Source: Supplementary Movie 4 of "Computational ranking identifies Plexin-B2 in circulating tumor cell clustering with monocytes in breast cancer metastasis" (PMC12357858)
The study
The authors ask whether the transmembrane protein Plexin-B2 (PLXNB2, PB2) has a role in the grouping of breast cancer cells with each other and with white blood cells, and in metastasis. They lower or remove PLXNB2 in tumor cells and follow the cells in culture and in mice.

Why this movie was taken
It is the knockdown condition of a clustering assay. Human MDA-MB-231 triple-negative breast cancer cells were transfected with a SmartPool siRNA against PLXNB2 (siPB2). Companion movies show control siRNA and a single PLXNB2 siRNA. By the general protocol, cells were trypsinized, dispersed to single cells and plated at 20,000 per well in PolyHema-coated 96-well plates, then imaged in an IncuCyte. A cluster is defined as two or more cells. Green marks the tumor cells, probably the Luc2-eGFP label (not stated for this movie); it does not report PLXNB2. Single panel, field 1.70 x 1.27 mm, scale bar 300 µm. There are 10 frames; no clock is printed and the frame interval is not given.

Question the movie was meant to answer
How do tumor cells with reduced PLXNB2 arrange themselves over time in suspension?

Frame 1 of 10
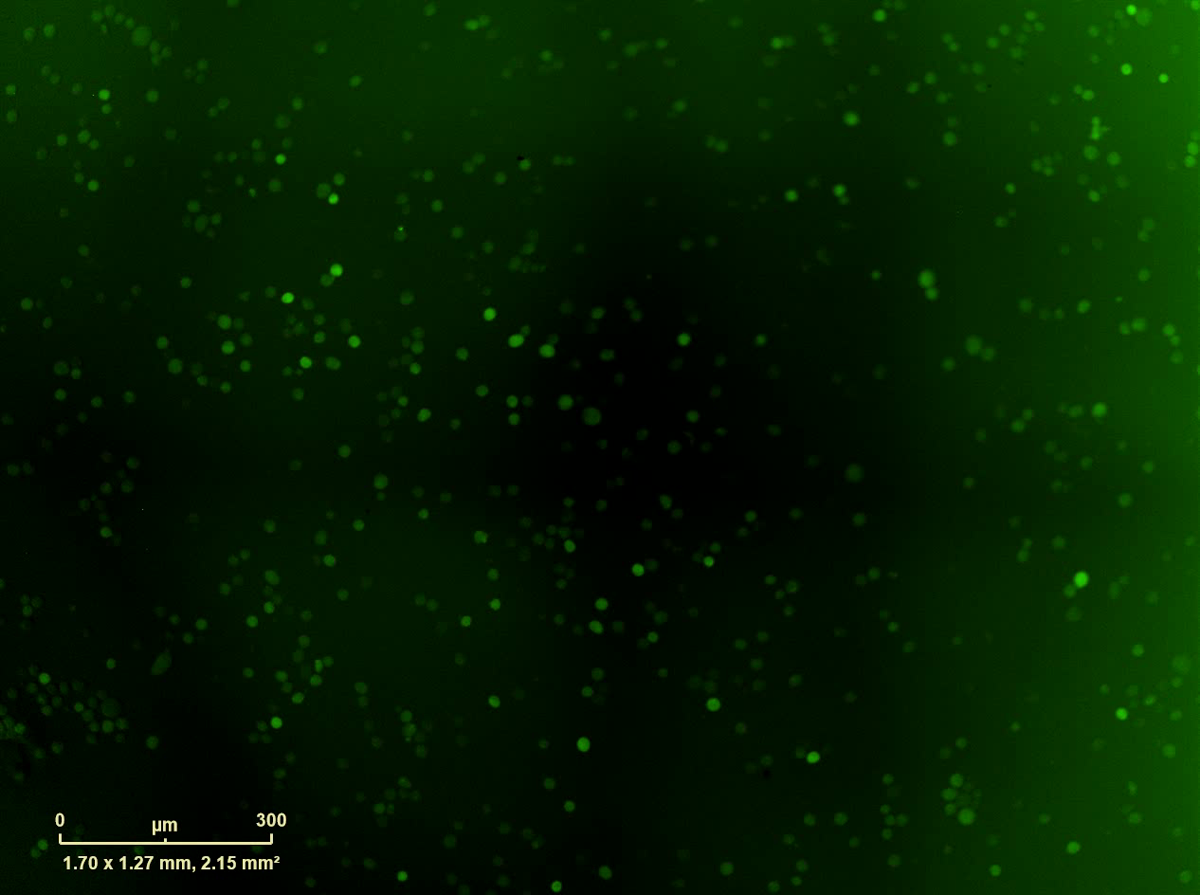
These MDA-MB-231 breast cancer cells have been stripped from their dish and placed on PolyHema, which blocks attachment to the substrate, so the main partners left for them to adhere to are one another. The setting loosely models tumor cells adrift in blood, where clusters are known from other work to seed metastases more efficiently than single cells. This line is mesenchymal and has little E-cadherin, so its clustering is thought to rely on other surface proteins, such as CD44 and ICAM1. Plexin-B2 is a semaphorin receptor that signals to Rap and Rho GTPases, and so could affect adhesion and cortical tension. The siRNA pool should lower it without necessarily abolishing it, and the assay asks whether cells that meet still stay together.

At the start the population is largely dispersed: most cells are rounded singles roughly 15–20 µm across, as expected after trypsin and without substrate to spread on. Some already touch in pairs, and loose groups lie close together, most densely near the lower-left edge. These may be incomplete dissociation or chance settling; one frame cannot show whether the contacts are adhesive. The cells differ in brightness, which probably reflects label level and focus, and says nothing about how much PLXNB2 each retains.

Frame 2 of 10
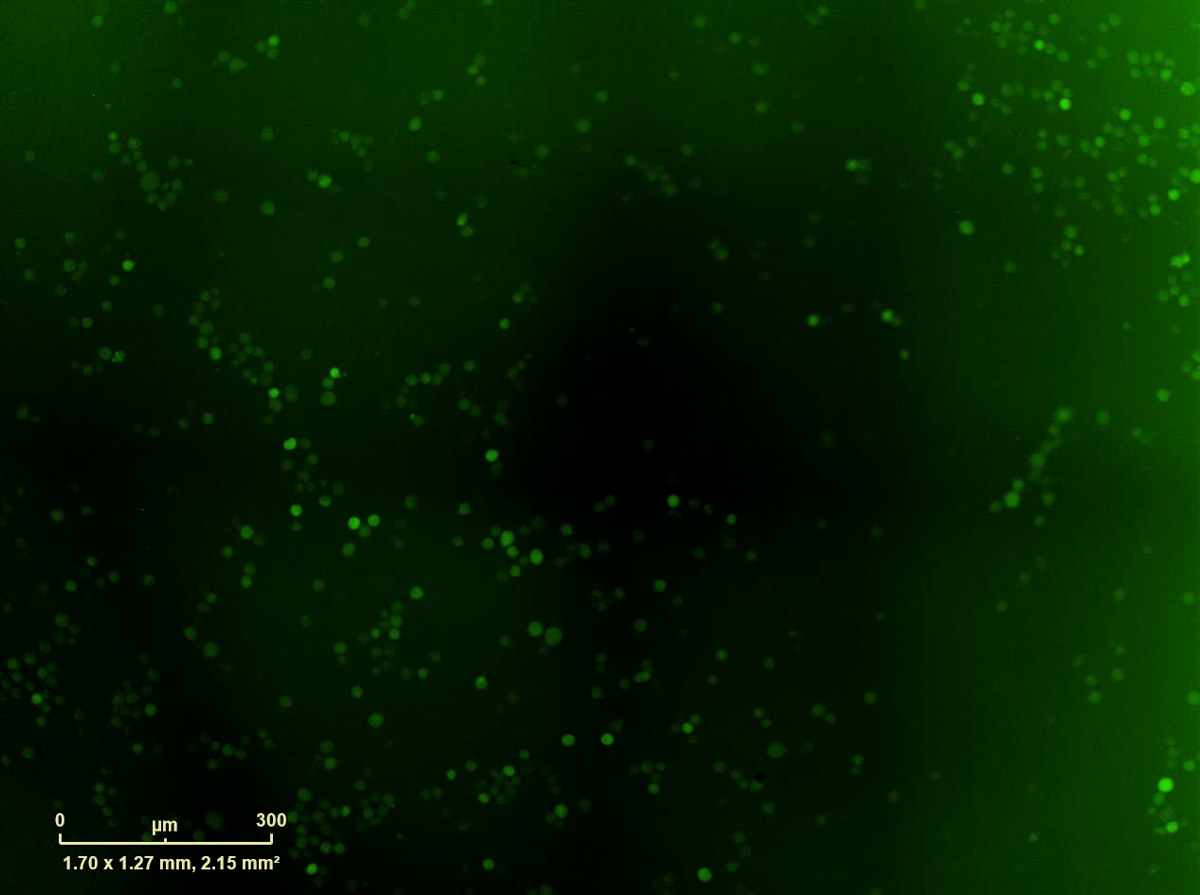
The knockdown cells are being gathered into neighbourhoods but have not fused into compact aggregates. The once evenly sprinkled cells now lie in short chains and loose patches, including a string well over 100 µm long right of centre and a crowd toward the upper right, while the middle of the field has thinned out. Rounded cells on PolyHema have little to pull against, so this is probably passive drift, from convection or plate handling, rather than directed migration. The positions changed too much to follow most individuals across the gap.

Drift brings cells into contact; adhesion must then hold them. The chains suggest that some contacts stick despite reduced PLXNB2, or that flow has merely lined cells up. Within the groups most cells stay round and separately outlined, often with gaps, so there is no sign yet of the flattened, widened contacts of compaction. Many singles and pairs remain. Surface proteins clipped by trypsin may also still be recovering.

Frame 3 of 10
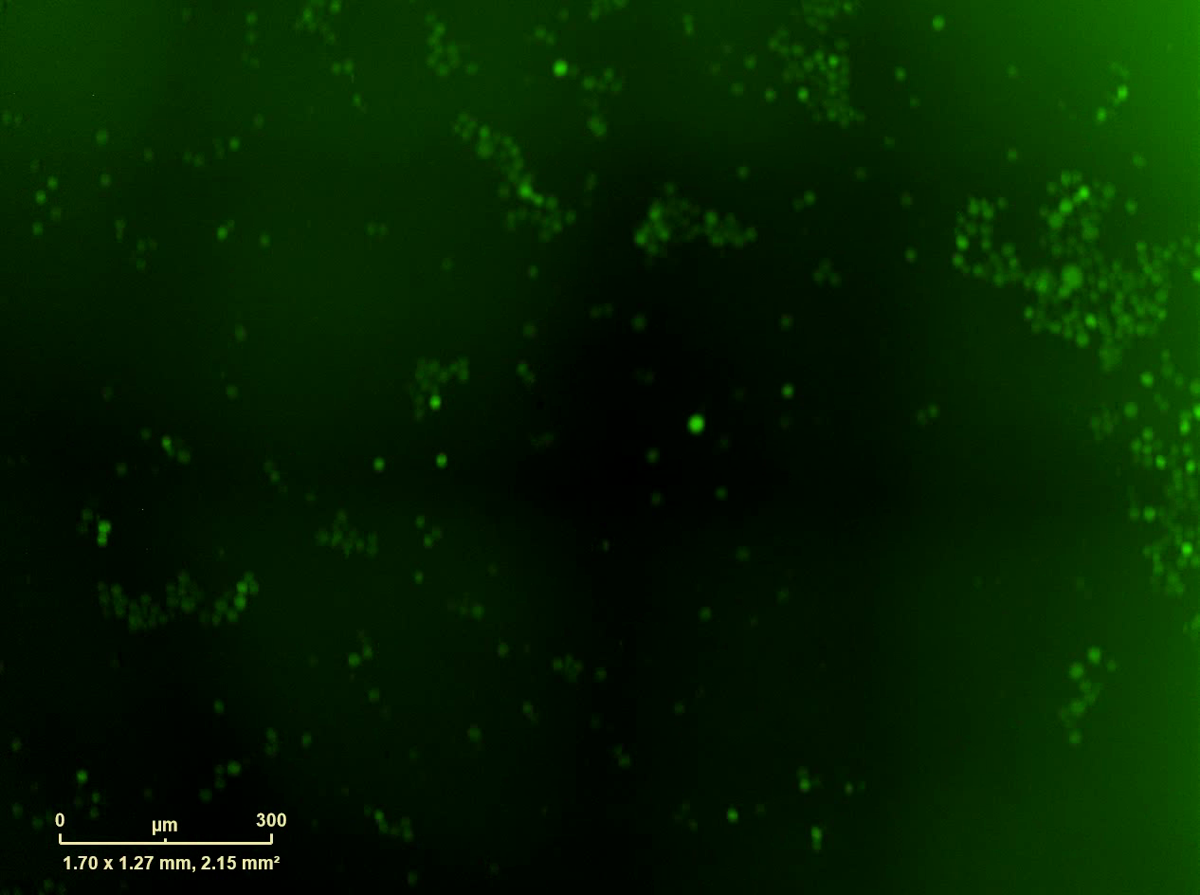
The knockdown cells are now sticking together: the loose neighbourhoods have become branched, lacy aggregates, and far fewer singles remain between them. Toward the upper right, the scattered crowd has given way to a sheet of many dozens of cells roughly 300 µm across, with side arms and open gaps. Smaller chains and patches have formed elsewhere. Cells now touch over long stretches, which makes real adhesion more likely than mere lining-up by flow, although drift probably still brings them together.

The ragged outlines suggest that cells hold where they first meet and do not roll or pull into a sphere. Most are still round and individually visible, so contacts have probably not widened through cortical tension and stronger adhesion. Residual PLXNB2 or other adhesion proteins, perhaps restored after trypsin, could supply this early attachment. Reduced PLXNB2 therefore does not prevent clustering; whether it slows or loosens it needs the control.

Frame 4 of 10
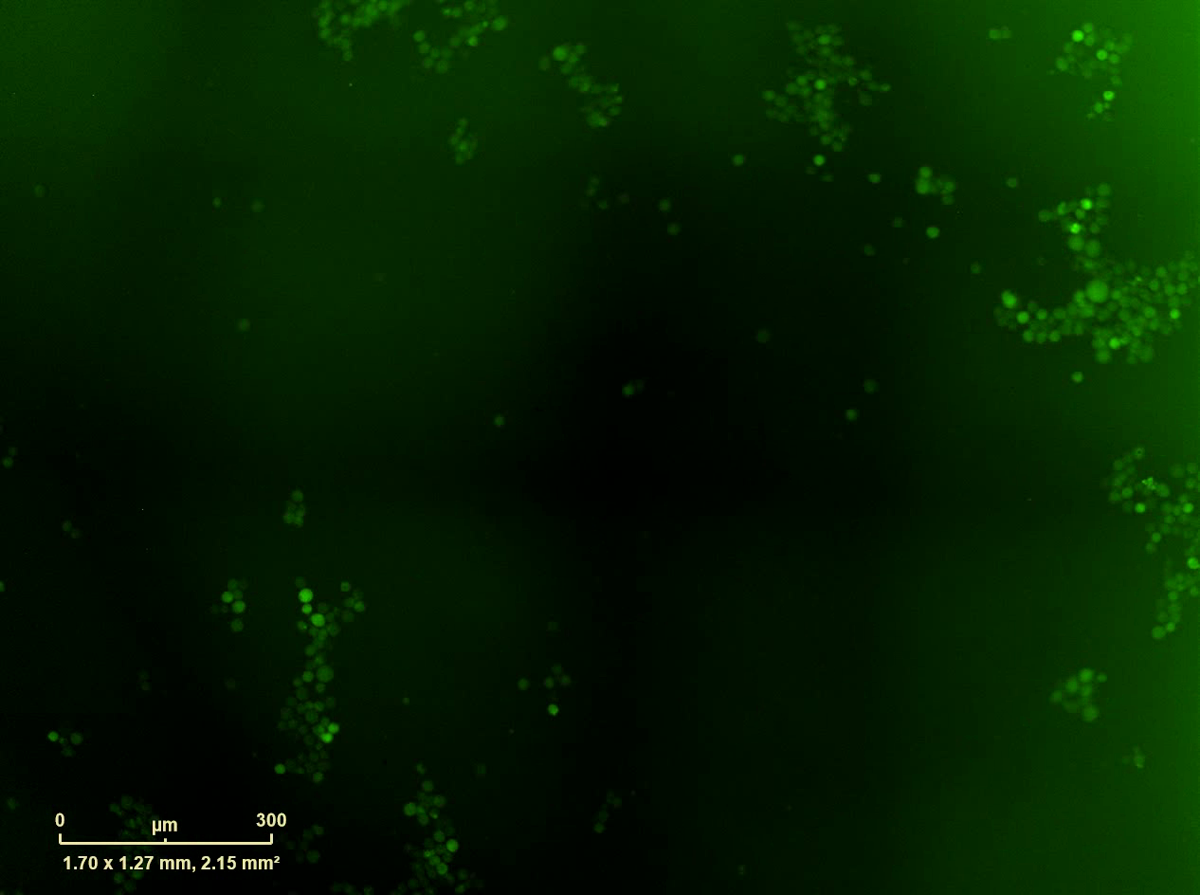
The knockdown cells are holding the contacts they have made, and their aggregates now move and bend as units. The large group toward the upper right is recognisable by an unusually big cell, about 30 µm across and possibly polyploid. Around it the body persists, but its left arm has swung down and shortened, and its open upper lobe has gathered into a knot on a narrow neck. Such bending without breaking up supports real adhesion, with contacts loose enough for cells to shift past one another. Drift, cell-generated tension or both could drive this.

Far fewer singles remain, and the middle of the field is nearly empty, while a column over 250 µm long occupies the lower left. Cells have probably joined groups, but some may have drifted out of view, so the loss of singles is not a measure of capture. Sharper focus shows most cells still round with scalloped outlines, so compaction remains weak.

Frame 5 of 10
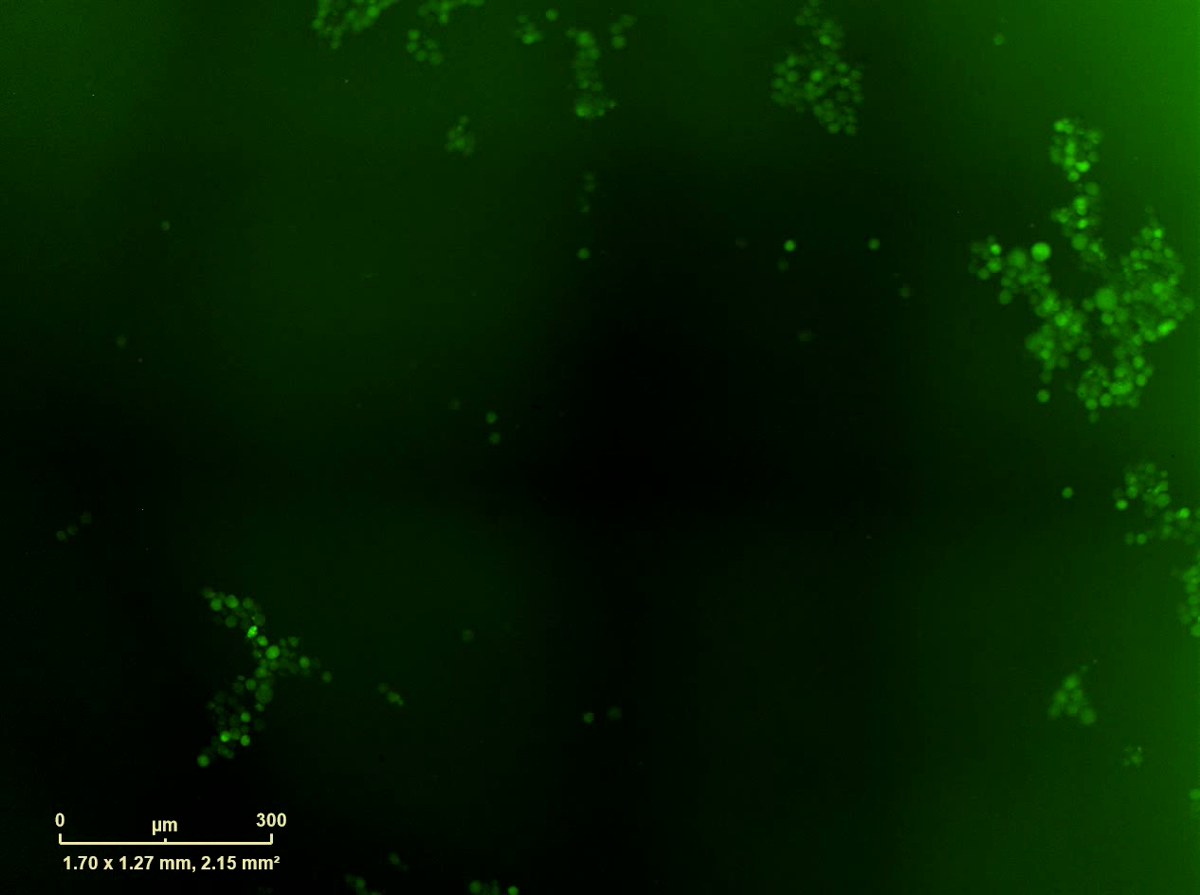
The knockdown aggregates now appear to be growing mainly by joining one another, not by capturing single cells, although not all of the gain need be new contact. The large group, still anchored around its giant cell, probably gained the patch that lay just above it, which now sits at the tip of the upper lobe across a very thin bridge, so the whole spans roughly 420 µm. A small clump near its left arm is also gone from its old place, and that arm is thicker and now carries a second large, bright cell. The group ran off the edge of the field before and now lies almost wholly inside it, so some of its right and lower cells may simply have turned into view. The lower-left column has bent and carries a new side arm where a separate clump of a few cells had been nearby. Frame spacing makes these identities likely, not certain.

Some tightening is beginning: the group at the upper centre has drawn in its side arms and looks rounder, and cells in the large group's right lobe overlap with less distinct borders. Cortical tension could do this, as could stacking or tilting. The large group also opened internal gaps, so compaction is local and weak.

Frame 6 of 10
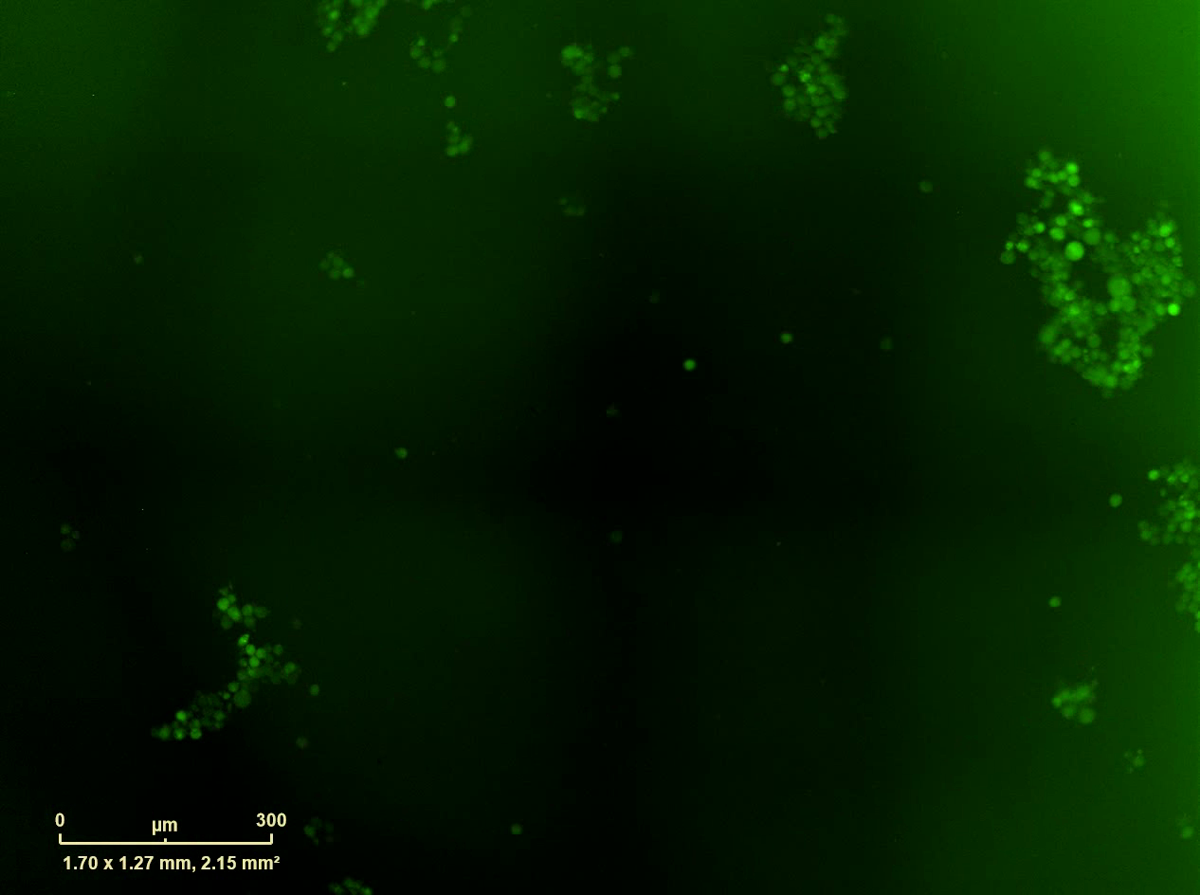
The large knockdown aggregate is now folding in on itself, with its arms making new contacts with each other. The left arm and upper lobe, separate before, have swung together and joined, closing the open bay beside the giant cell into an internal hole. The giant cell and a second large, bright cell in the left arm have moved from roughly 115 to 80 µm apart, and the whole has shortened from about 425 to 350 µm. The thin bridge to the upper patch was not lost, which supports the merger suggested earlier.

Adhesion that trades free surface for contact, helped by cortical tension, would pull arms together like this, although flow could also fold a floppy sheet. The upper-centre group has narrowed too. In contrast, the lower-left column has swung its lower arm outward and thinned to a near-break below its top clump, so its links look weak. Most cells remain round and separately outlined: the aggregates are rearranging more than compacting.

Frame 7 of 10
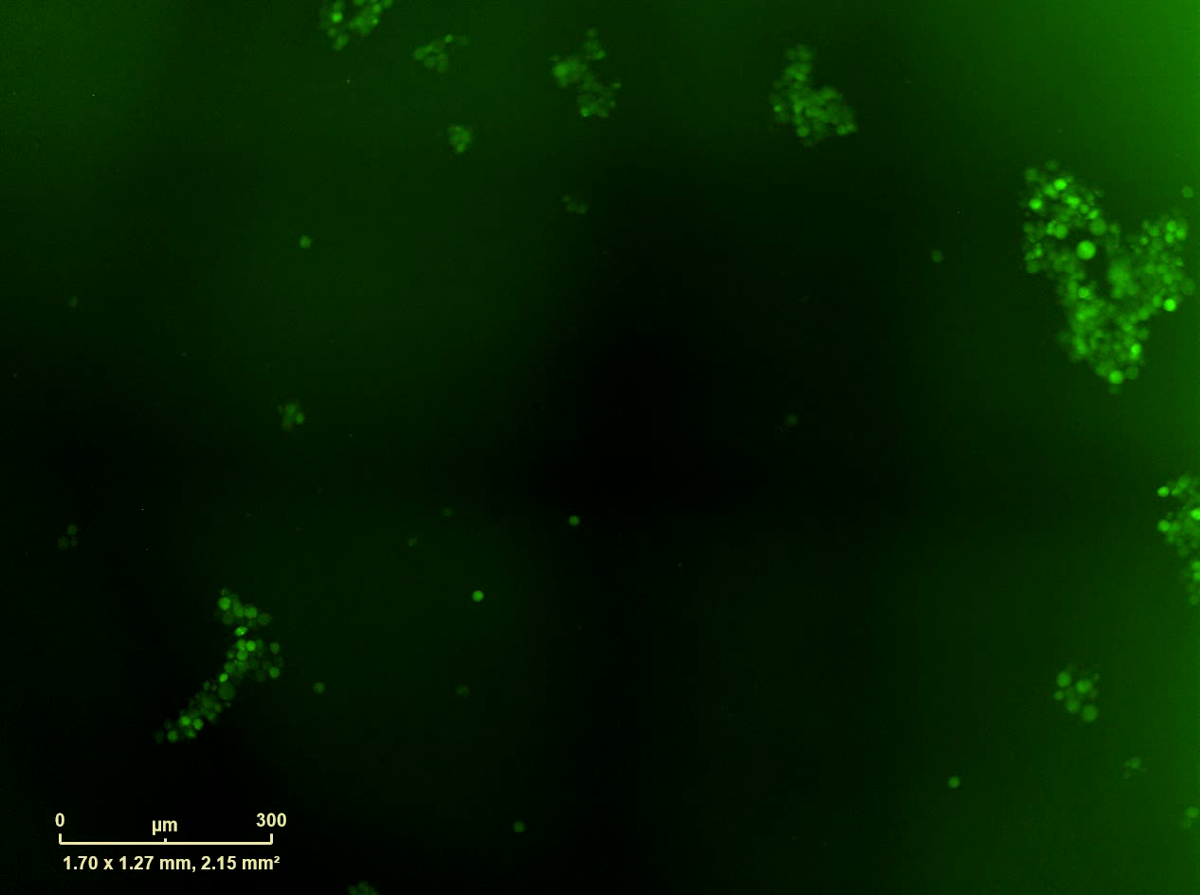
The large knockdown aggregate is now closing its gaps, going from a folded lace toward a thicker mass. Its lower internal gap has largely filled, the hole beside the giant cell has narrowed to a slit, and the thin bridge to the upper patch has become a broad band. The giant cell and its bright neighbour are now about 65 µm apart, down from 80, and the left spur has been drawn in. The giant cell has also blurred while that neighbour stays sharp, so cells are probably piling up in depth. Adhesion and cortical tension would produce this steady inward pull, though settling could add to it.

The upper-centre group has shortened into a bent, denser form. The lower-left column has drawn in its side arm and closed its near-break, so its links are stronger than I suggested. Compaction remains partial: the large aggregate keeps a deep notch, many cells are still round, and the lower-right clump has loosened. Isolated cells continue to drift without obvious capture.

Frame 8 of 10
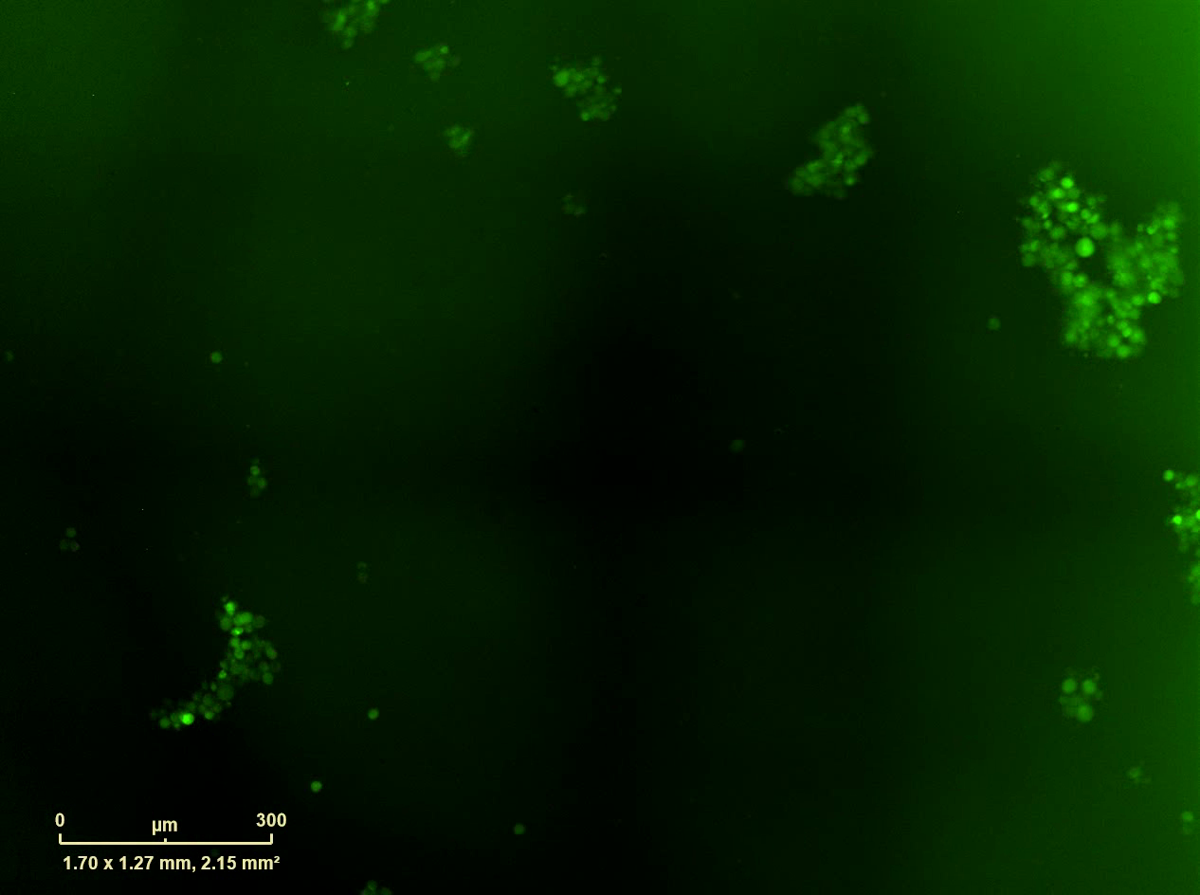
The knockdown aggregates are still pulling in their projections, so rounding continues even though no large merger is visible. The big aggregate has lost its pointed lower end, which is now a blunt edge, and has shortened from roughly 320 to 280 µm. The group near the top, left of centre, has drawn the few-cell clump at its side into one patch, and the lower-left column has shortened and thickened in its middle. Several groups tightening at once fits cortical tension acting through held contacts better than a single flow, though folding or tilting in depth could contribute.

The slit between the two large cells has not closed, but it is shorter and covers somewhat less area than before, so filling continues slowly. The bright neighbour still stands out sharply beside it, while the giant cell across the slit stays blurred among overlapping cells. That keeps stacking in depth likely there. The two large cells are about 65 µm apart, no closer than before, so the shortening comes from the lower end and not from a uniform inward pull. The upper-centre group has shifted about 80 µm and turned as a unit, holding together while it probably drifts. Scattered singles remain unattached.

